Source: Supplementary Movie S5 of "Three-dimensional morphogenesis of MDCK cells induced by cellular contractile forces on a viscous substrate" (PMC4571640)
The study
The authors grow MDCK (dog kidney epithelial) cells on matrigel, a viscous extracellular matrix gel. They treat the gel with genipin, a cross-linker of amino groups, at 0, 0.25 or 0.50 mM to alter its viscosity, and ask how the substrate and cellular contractile force relate to the shape of cell groups.

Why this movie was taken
It is one of three movies (S4 to S6) comparing the gel around cells on substrates of different viscosity. From the order, this is probably the 0.25 mM genipin gel, but the caption does not say so. Single phase-contrast view (grey, 10x objective) of a cell mass on the gel. Latex beads 2 µm wide are embedded in the gel as position markers; tracking software draws them as magenta spheres and their tracks as green lines. The methods give one image every 5 min; no clock is printed. The white scale bar is probably 50 µm, as in a similar figure.

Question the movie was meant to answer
Do the beads in the gel around the cells change position over time, and if so where, in which direction and how far?

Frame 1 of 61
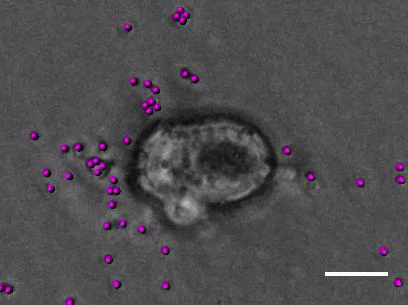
The MDCK cells form one compact mass on the gel, a smooth oval about 105 by 70 µm if the scale bar is 50 µm, so probably dozens of cells. Its rounded outline suggests that cell-cell adhesion and cortical actomyosin tension dominate over spreading. In other work, MDCK cells join through E-cadherin junctions coupled to actomyosin and grip laminin and collagen in matrigel through integrins, so contraction inside the group can be passed to the matrix. A darker region toward one end of the mass could be a lumen, but phase contrast alone cannot separate that from a difference in thickness. A rounded lobe bulges from the lower edge, perhaps a protruding cell or one being shed.

Matrigel is viscoelastic: under sustained pull it can flow as well as stretch, and in other cultures it creeps irreversibly over hours under cell contraction (PMC6834294); genipin cross-links should resist that flow. The beads report this. Convergence on the mass would indicate inward traction, outward motion would suggest pushing or expansion, and shared drift would mean movement of the whole gel or stage. Beads lie from just beside the mass to roughly 130 µm away, though mostly on one side, so distance effects can be tested better there. No tracks exist yet; this is the reference position, and it says nothing about forces already present.

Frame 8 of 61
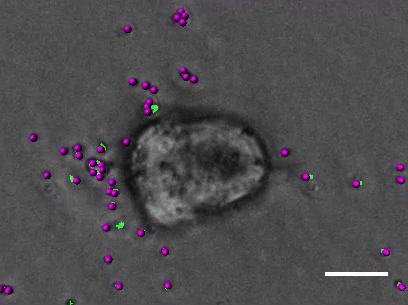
The cell mass is remodelling itself into a more compact shape while starting to displace gel on one side. Over about 35 min the lobe loses its narrow neck and merges into a broad corner of the mass, which weakens the shedding idea and favours a cell, or a few, being drawn back in. Junctional adhesion and cortical actomyosin contraction would do this, though rearrangement within the group could contribute.

The narrow tip at the opposite end retracts about 6 µm. Beyond it, two beads move about 4 µm toward the mass while the most distant pair barely moves, which suggests local pulling through the gel rather than stage drift. On the lobe side, one bead creeps about 6 µm inward, but most neighbours shift only 1–2 µm, without converging. Traction is therefore probably patchy, and it is too early to tell viscous flow from recoverable stretch.

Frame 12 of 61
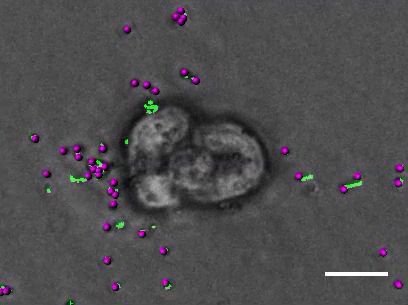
The cell mass is dividing into rounded subgroups while it pulls gel inward along its long axis. Over 20 min a notch deepens beside the old lobe, a cleft then opens on the opposite flank, and by the last 5 min two lobes stand clear of the main body. So the compaction I described earlier was temporary: the lobe has become distinct again. Cortical tension within each subgroup, with local loosening or rearrangement of junctions between them, would explain this. One lobe bulges outward by about 14 µm while the other draws in by a similar amount, so that end may be turning as a unit.

Beyond the tip, the two beads advance a further 5 and 11 µm toward the mass, and one bead on the lobed side moves about 10 µm inward. The distant pair and most neighbours barely move, which argues against drift and supports patchy traction. Such uneven movement suggests local strands or layers bear the load, though bead depth is unknown. No bead has yet rebounded, so flow is possible but unproven.

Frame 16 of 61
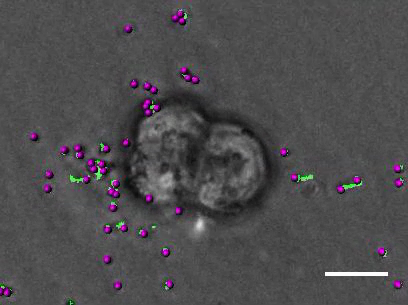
The cells are reorganising from several small lobes into two larger rounded groups, while their pull on the gel weakens. Within about 10 min the two lobes at one end merge along their shared side, and the central rounded cluster slides about 20 µm into the main body. A single furrow now separates two units, so the subdivision I described last time was partly a stage in regrouping. Re-formed cadherin contacts plus cortical tension within each unit could do this, with weaker adhesion at the furrow. Cells changing depth could contribute.

The mass stays about 105 µm long, so this is internal rearrangement rather than overall shrinkage. Beyond the tip, the two displaced beads advance only about 3 and 2 µm, and neither springs back. That fits flow or sustained tension, but cannot separate them. Markers newly drawn beside the mass are probably new or regained detections, not beads that travelled there. The bright body now beside the furrow could be shed material, but its origin is unclear.

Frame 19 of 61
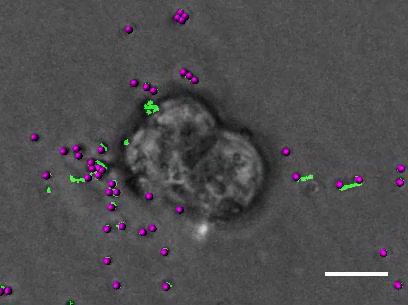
The cells are remodelling their internal boundaries again while their net pull on the gel nearly stops. Over the first 10 min the two groups join more broadly along their lower side, erasing the gap there, while the furrow on the opposite flank persists and shifts about 13 µm toward the tip end. In the last 5 min a shallow notch appears on the far shoulder and the lower margin becomes uneven, so the two-unit arrangement was not settled either. Cells exchanging neighbours as junctions reform under cortical tension could do this. Partial rotation of the mass is possible, as in other MDCK groups in matrigel, but the changing shape does not establish it.

The two long-track beads beyond the tip hold their inward gains, apart from a small, mostly sideways shift in one. Two beads at the lower margin also stay nearly put as the cells rearrange beside them, suggesting forces balanced largely within the mass. The lack of clear recoil fits flow, but sustained tension remains possible.

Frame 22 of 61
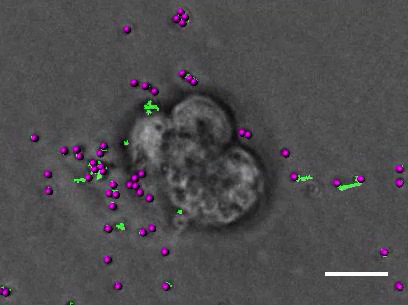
The cell mass now looks partly turned as well as regrouped, and its cells slide over the gel without dragging it far. Over 15 min the upper lobe shifts about 12 µm toward the tip end, and the furrow travels about 20 µm around the margin in the same sense, continuing its earlier movement. This strengthens the case for partial rotation, though neighbour exchange remains possible. In the last 5 min the lower margin near the old lobe retreats by roughly 25–30 µm, leaving three rounded units. Local release of integrin adhesions, with cortical tension rounding each unit, would explain this.

A bead beside that retreating edge moves less than 2 µm, so the cells probably slipped off or lifted away from this patch. Markers appearing where cells withdrew are probably uncovered beads. The long-track beads beyond the tip keep their inward gains, changing by no more than about 2 µm. Large cell movements therefore need not produce large gel displacement.

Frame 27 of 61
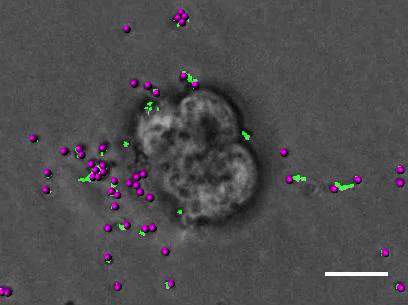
The cells are re-forming contacts between their rounded units while the mass draws gel in slowly again. Over the first 10 min the two upper units join into one band, separated from the lower unit by a cleft. That internal boundary then blurs, although its furrow on the tip side remains. Renewed cadherin contact could reunite the units, with cortical tension keeping the furrow curved. The furrow moves only about 5 µm in 25 min, so the rotation I favoured last time has stalled, or the earlier shift was mainly neighbour exchange.

Beyond the tip, the nearer tracked bead gains about 4 µm toward the mass, while the next moves about 5 µm, mostly sideways. Several beads on the other flanks edge inward by 2–4 µm, so weak traction now acts on more than one side; the distant pair barely moves. The lower unit's tip-side edge retreats about 5 µm meanwhile, consistent with contraction pulling attached gel. The earlier inward gains still show no recoil, which favours flow but does not rule out maintained tension.

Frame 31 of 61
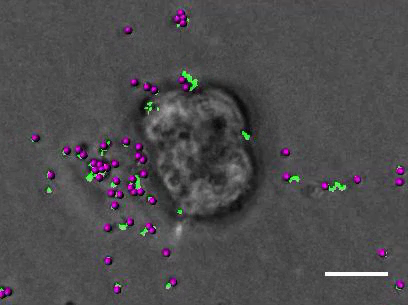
The cell mass is compacting as one body again, with its rounded units fusing under a smoother outer margin while it keeps drawing in gel. Over 20 min the upper notch fills and the tip-side furrow flattens, mostly in the last 10 min, and the mass narrows from about 94 to 83 µm with little change in height. Renewed cadherin contact, with cortical actomyosin tension shared around the whole group, probably does this, though some cells may have changed depth.

Beyond the tip, the second tracked bead moves about 7 µm inward and the nearer one about 3 µm, while the bead just behind them and the distant pair hardly move. Several beads on the opposite flank also move 2–3 µm inward. One bead beside the closing notch instead slides about 7 µm along the margin, so local cell rearrangement also drags gel sideways. Some lower beads stay put or drift slightly outward. Traction remains patchy, and the renewed advance without recoil still fits slow gel flow or sustained tension.

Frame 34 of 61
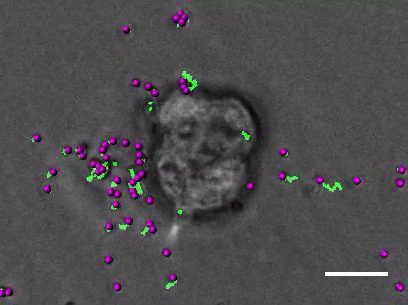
The cells are splitting into upper and lower groups again, so the fusion I described last time was only temporary. Over 15 min the upper group's edge away from the tip draws in by about 10 µm, fastest in the last 5 min, while its tip-side edge advances about 6 µm. The lower group retracts about 6 µm on the tip side, so the furrow between them deepens and a notch returns at the top. These opposed shifts suggest the groups are sliding past one another, or renewed partial rotation in the earlier sense. Cortical tension within each group and junctional slippage between them could drive this.

Beyond the tip, the nearer tracked bead moves about 3 µm inward and the second about 4 µm inward plus a similar sideways step, while the distant pair barely moves. Below the mass, one bead moves about 4 µm toward it. Beads near the withdrawing upper edge move less than about 3 µm, so those cells probably slip or detach. The traction-bearing contacts therefore appear local, still without recoil beyond the tip.

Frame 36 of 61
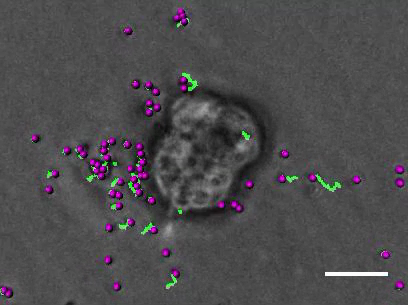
The cells continue the turn suspected last time, and the two groups are joining again as they go. Over 10 min the upper group shifts about 4–10 µm toward the tip side, the lower group's tip-side edge withdraws about 12 µm, and the top notch smooths out. The furrow between them widens into a shallow concavity and slides down the margin, the same sense as before. Detail inside the mass turns the same way by roughly 7–8°, so this is more than a change of outline. This strengthens the case for partial rotation, with cells probably sliding along remodelling junctions, though neighbour exchange could add to it.

Beyond the tip, the second tracked bead moves about 6 µm inward, mostly in the last 5 min, while the nearer bead shifts only 2–3 µm sideways. The farther bead has now travelled about 38 µm overall against 23 µm for the nearer, so pull does not simply fade with distance; a loaded matrix strand or different bead depths could explain this. A bead below advances about 4 µm. Markers at the vacated lower margin are probably uncovered beads: one dark spot was already there.

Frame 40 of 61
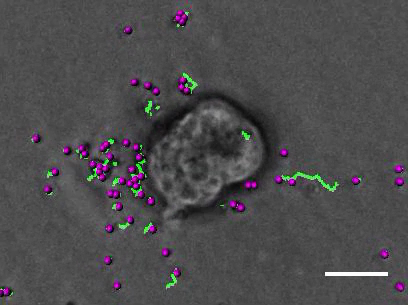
The cells keep turning as a joined group, while a narrow track of gel beyond the tip is hauled in at its fastest sustained rate so far. Over 20 min the top shoulder shifts toward the tip side, the tip-side lobe dips and the furrow slides another 15 µm or so along the lower margin, all in the same sense as before. This further supports partial rotation, probably with junctions holding the group together. At the lower margin a thin stalk becomes clearer, linking the mass to the bright body, which edges inward. It may be a trailing adhesion or a reattached protrusion, making inert debris less likely.

The second tracked bead advances about 16 µm fairly steadily, while the nearer gains only 3 µm and the bead behind barely moves. Such a mismatch implies a loaded strand, separate depths or bead slippage, rather than the gel moving as one sheet. Other flanks shift little, some beads slightly outward where the margin advances. Steady advance without recoil suggests flow, but continued pulling remains possible.

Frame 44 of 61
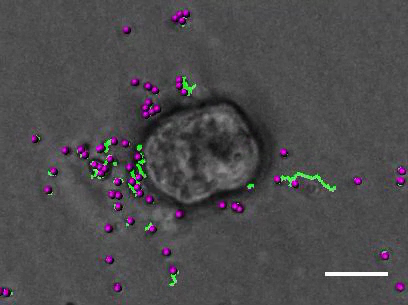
The cells are rounding into a smoother, more compact oval as their turn continues, but the strong pull on the gel beyond the tip has stopped. Over 20 min the top shoulder shifts about 12 µm toward the tip side, and the shallow remaining furrow moves about 9 µm along the lower margin in the same sense. The stalk narrows and parts from the mass in the first 5–10 min. The bright body then stays behind and fades, so it was probably attached by a trailing adhesion or retraction fibre that released. Cortical tension across the joined group would then smooth the lower edge.

The second tracked bead, hauled in 16 µm last time, now drifts about 2 µm outward. The nearer bead holds still, and most others shift by 3 µm or less. Traction has therefore probably weakened or lost its grip there. Retaining nearly all that displacement strengthens the case for viscous flow, although residual tension could still be holding the gel.

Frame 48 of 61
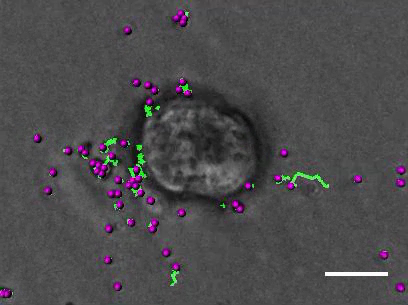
The cells keep reshaping and turning in the same sense, but the gel yields only slightly. Over 20 min the flank of the mass away from the tip swells about 7 µm upward and outward, while the lower edge withdraws about 6 µm and the top shoulder flattens. The last furrow on the lower margin fills, leaving a rounder outline with no clear subgroups. Cortical tension across well-joined cells would even out the surface this way. Detail inside the mass turns by about 6–7°, as much as the rim, so the group probably turns as a body rather than flowing only around its margin. A turn this small would hardly move the dark interior region, which stays near its place.

Several bead markers vanish where the upper flank advances, while a remaining one barely moves, so the cells probably cover or optically mask those beads rather than push them away. Beads just above and below the mass edge inward by about 3 µm. Beyond the tip, the second tracked bead gains about 3 µm, only in the last 5 min, and the nearer bead holds. Weak traction persists, still without large recoil.

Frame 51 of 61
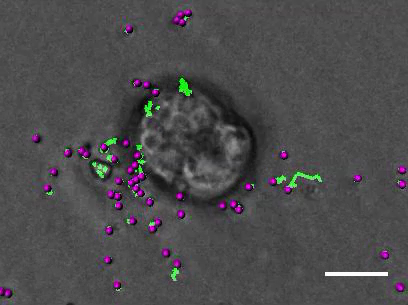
The cells are separating into rounded groups again while they go on turning, so the smooth outline in my last note was another temporary stage. A small notch opens in the lower margin within 5 min, then deepens into a cleft that sets off a rounded lower lobe on the tip side. Rounded contours about the size of single cells also become clearer inside the mass. Local junction loosening, with cortical tension rounding each group, would explain this, though cells changing depth could sharpen those contours too.

The upper margin advances about 7 µm, and the bead markers above it vanish one by one, probably covered or masked. The shoulder beside it draws in while the rim and the interior detail both turn by about 9–10° in the earlier sense. The new cleft therefore cuts into a group that is still rotating, so loosening at one boundary does not stop the cells moving together.

The tip-side edge retreats about 4 µm while the nearer bead beyond it moves about 4 µm inward, consistent with contraction pulling attached gel. The second bead moves a similar distance but mostly sideways, and the distant pair barely shifts. Traction has resumed, but locally and weakly.

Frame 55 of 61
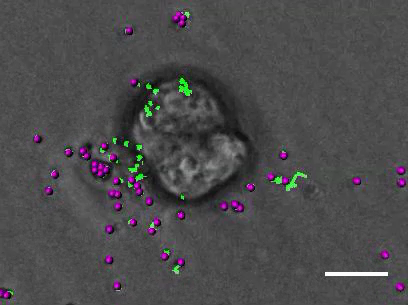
The cells are swapping one boundary for another: the lower cleft from my last note closes while a new furrow cuts in on the tip side, leaving an upper and a lower group. The furrow starts within 5 min as a small notch above the tip-side lobe and deepens as the upper group draws in beside it. Meanwhile the cleft fills over 10–15 min. Junctions probably loosened at one site and re-formed at another under cortical tension. The turn carries on underneath, by about 9° at the rim but only about 5° deeper in, and a cell-sized rounded contour in the lower group stays almost in place. Outer cells may therefore be slipping past the inner ones.

Beyond the tip, the nearer bead moves about 4 µm and the second about 7 µm, both mostly sideways toward the furrow's level and only slightly inward. Pull there may have changed direction as the groups rearranged. The distant pair barely moves. The second bead's track shortens because older positions are no longer drawn, not through recoil. On other flanks a few beads shift outward by up to 3 µm, and several beside the advancing margin opposite the tip vanish, probably masked.

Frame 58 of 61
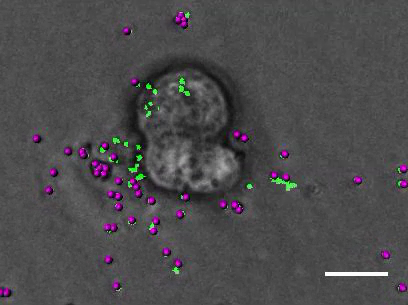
The cells are pinching into two rounded groups joined by a broad waist, extending the split from my last note, and the whole pair keeps turning. Over 15 min the tip-side furrow opens first as the upper group rounds out. A second indentation then forms on the opposite flank, where the margin draws in by about 8 µm. Cortical tension rounding each group, with fewer or looser junctions between them, would explain this. The upper edge advances about 6–9 µm and the lower withdraws about 4–6 µm, so the mass is redistributing rather than shrinking. Rim and interior detail turn together by about 14° in the earlier sense, faster than before, as the tip-side lobe swings downward. A small notch also cuts the lower margin within 10 min.

Beyond the tip, the nearer bead moves about 3 µm outward and the second a similar distance sideways, although the tip-side edge retreats. Traction there has therefore eased or slipped, with at most slight recoil. One marker returns at the vacated lower margin within about 3 µm of its old track, supporting my view that such beads were masked rather than pushed away. The two newly marked in the tip-side furrow were probably uncovered too.

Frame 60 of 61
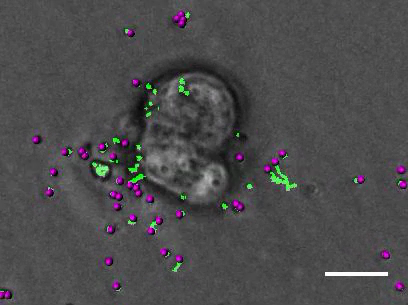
The cells turn faster, by about 12–13° in 10 min, while pulling hard on one strip of gel beyond the tip. The upper group slides about 7 µm toward the tip side. The lower group's tip-side edge withdraws about 11 µm as its lower edge pushes outward about 8 µm, so the furrow descends in the same sense. The opposite indentation fills within 5 min, so the symmetric pinching I described was brief. A rounded, cell-sized contour sharpens in the lower group, perhaps a cell rounding or changing depth.

The second tracked bead moves about 15 µm inward and toward the upper group, faster in the last 5 min; the nearer moves about 7 µm similarly, while their neighbour and the distant pair shift little. Renewed actomyosin pulling through a local adhesion or matrix strand probably explains this. The beads' sideways motion runs against the sense of the turn, so passing cells do not simply sweep them along; crawling cells that pull gel backward could do this, but that is a guess. The earlier easing was therefore temporary. Single beads above and below edge inward by about 4 µm. Markers lost in the flank cluster and furrow reflect failed detection, not clear gel movement.

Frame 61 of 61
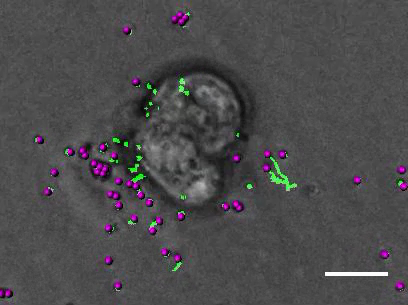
The cells are still turning in the same sense, by about 10° in 5 min, while they go on hauling the same narrow strip of gel. The upper group advances about 4–5 µm toward the tip side, while the lower group's tip-side edge withdraws about 5 µm, opening the furrow between them; the opposite flank bulges by a similar amount. Groups sliding along remodelling junctions under cortical tension would do this. The rounded contour in the lower group loses its sharp outline, so it was transient.

Beyond the tip, the second bead jumps about 8 µm toward the upper group, slightly less than the roughly 10 µm of the 5 min before, and is now as close to the mass as the nearer bead, which moves only about 1 µm. A bead beside the furrow edges inward about 3 µm; the distant pair stays put. Traction thus remains local, probably carried by a strand or layer. The accumulated displacement, never largely reversed, favours viscous flow, but without releasing the cells' pull, stored elastic stretch cannot be excluded. The flank cluster's markers return in place, confirming failed detection.

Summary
MDCK cells hold together through junctions and contract with actomyosin; in other work, integrins pass that force to matrigel. Here the mass never settled. At 5 min per frame, the movie covers about 5 h. The compact oval broke into rounded subgroups by 55 min, regrouped by 75–90 min and fused again near 150 min. From about 75 min the mass turned in one sense, stalling at about 110–130 min, then going on through every later split and quickening in the last 20 min. Rim detail turned roughly 130° and interior detail about 100°, so much of this was real rotation, with some slippage between outer and inner cells. Its projected area fell by about a fifth between 130 and 180 min and partly recovered at the end. It was smooth by 235 min, then split again. Its centre shifted about 30 µm, mostly toward the upper flank and only about 10 µm away from the tip. Traction came in bursts, probably at a few adhesions: strong beyond the tip at 40–55, 170–195 and 285–300 min, weak between. The gel kept most of its displacement, favouring flow, but maintained tension could do the same.

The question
Yes, inward, but only a few beads move far. Beyond the tip, the second bead travelled about 75 µm net and the nearer about 35 µm, toward the mass and finally toward its upper group (frames 1, 19, 36, 51, 61). On the opposite flank one bead approached by about 20 µm in the first 130 min before joining a cluster. Below, three beads approached by about 24, 15 and 10 µm, mostly after frame 19, while one between them hardly moved. Just above, two beads moved about 6 and 11 µm, then were masked from about frame 50. Several beads on the flank opposite the tip crept 2–5 µm inward; most others barely moved. Far beads all around, including the distant pair, shifted together by about 2.5 µm, which is common drift. The movie answers clearly for tracked beads, but only partly for the whole gel: markers drop out and depth is unknown. In the sister movies, beads typically travel about 30 µm toward the mass in S4 and under 2 µm in S6, so this gel lies between. That fits resistance rising with viscosity if the movies are ordered by genipin dose, but each shows one group.

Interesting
First, gel motion is strip-like. The second bead overtook a neighbour that moved only about 4–5 µm and ended about 12 µm from it. A loaded strand, gel layers at different depths or bead slippage could explain this. I am confident of the mismatch, not the cause. Three-dimensional bead tracking with matrix imaging would test it.

Second, the mass turns as boundaries open and close, suggesting coordinated migration with junctional slippage. MDCK aggregates rotate in other cultures too (cited in PMC9943890). I am fairly confident of the turn, which the S6 group does not show, but not of how individual cells share it. Tracking labelled nuclei with E-cadherin imaging would separate rotation from neighbour exchange.

Third, the final pull on the tip-side beads runs partly against the sense of the turn, when passive sweeping would carry them with it. Crawling cells that pull gel backward could do this, but beads on other flanks show no consistent counter-motion, so this is a guess. Imaging labelled paxillin, and blocking integrins, would test it. Inhibiting myosin late in the movie would then show how much displacement springs back, separating elastic stretch from flow.

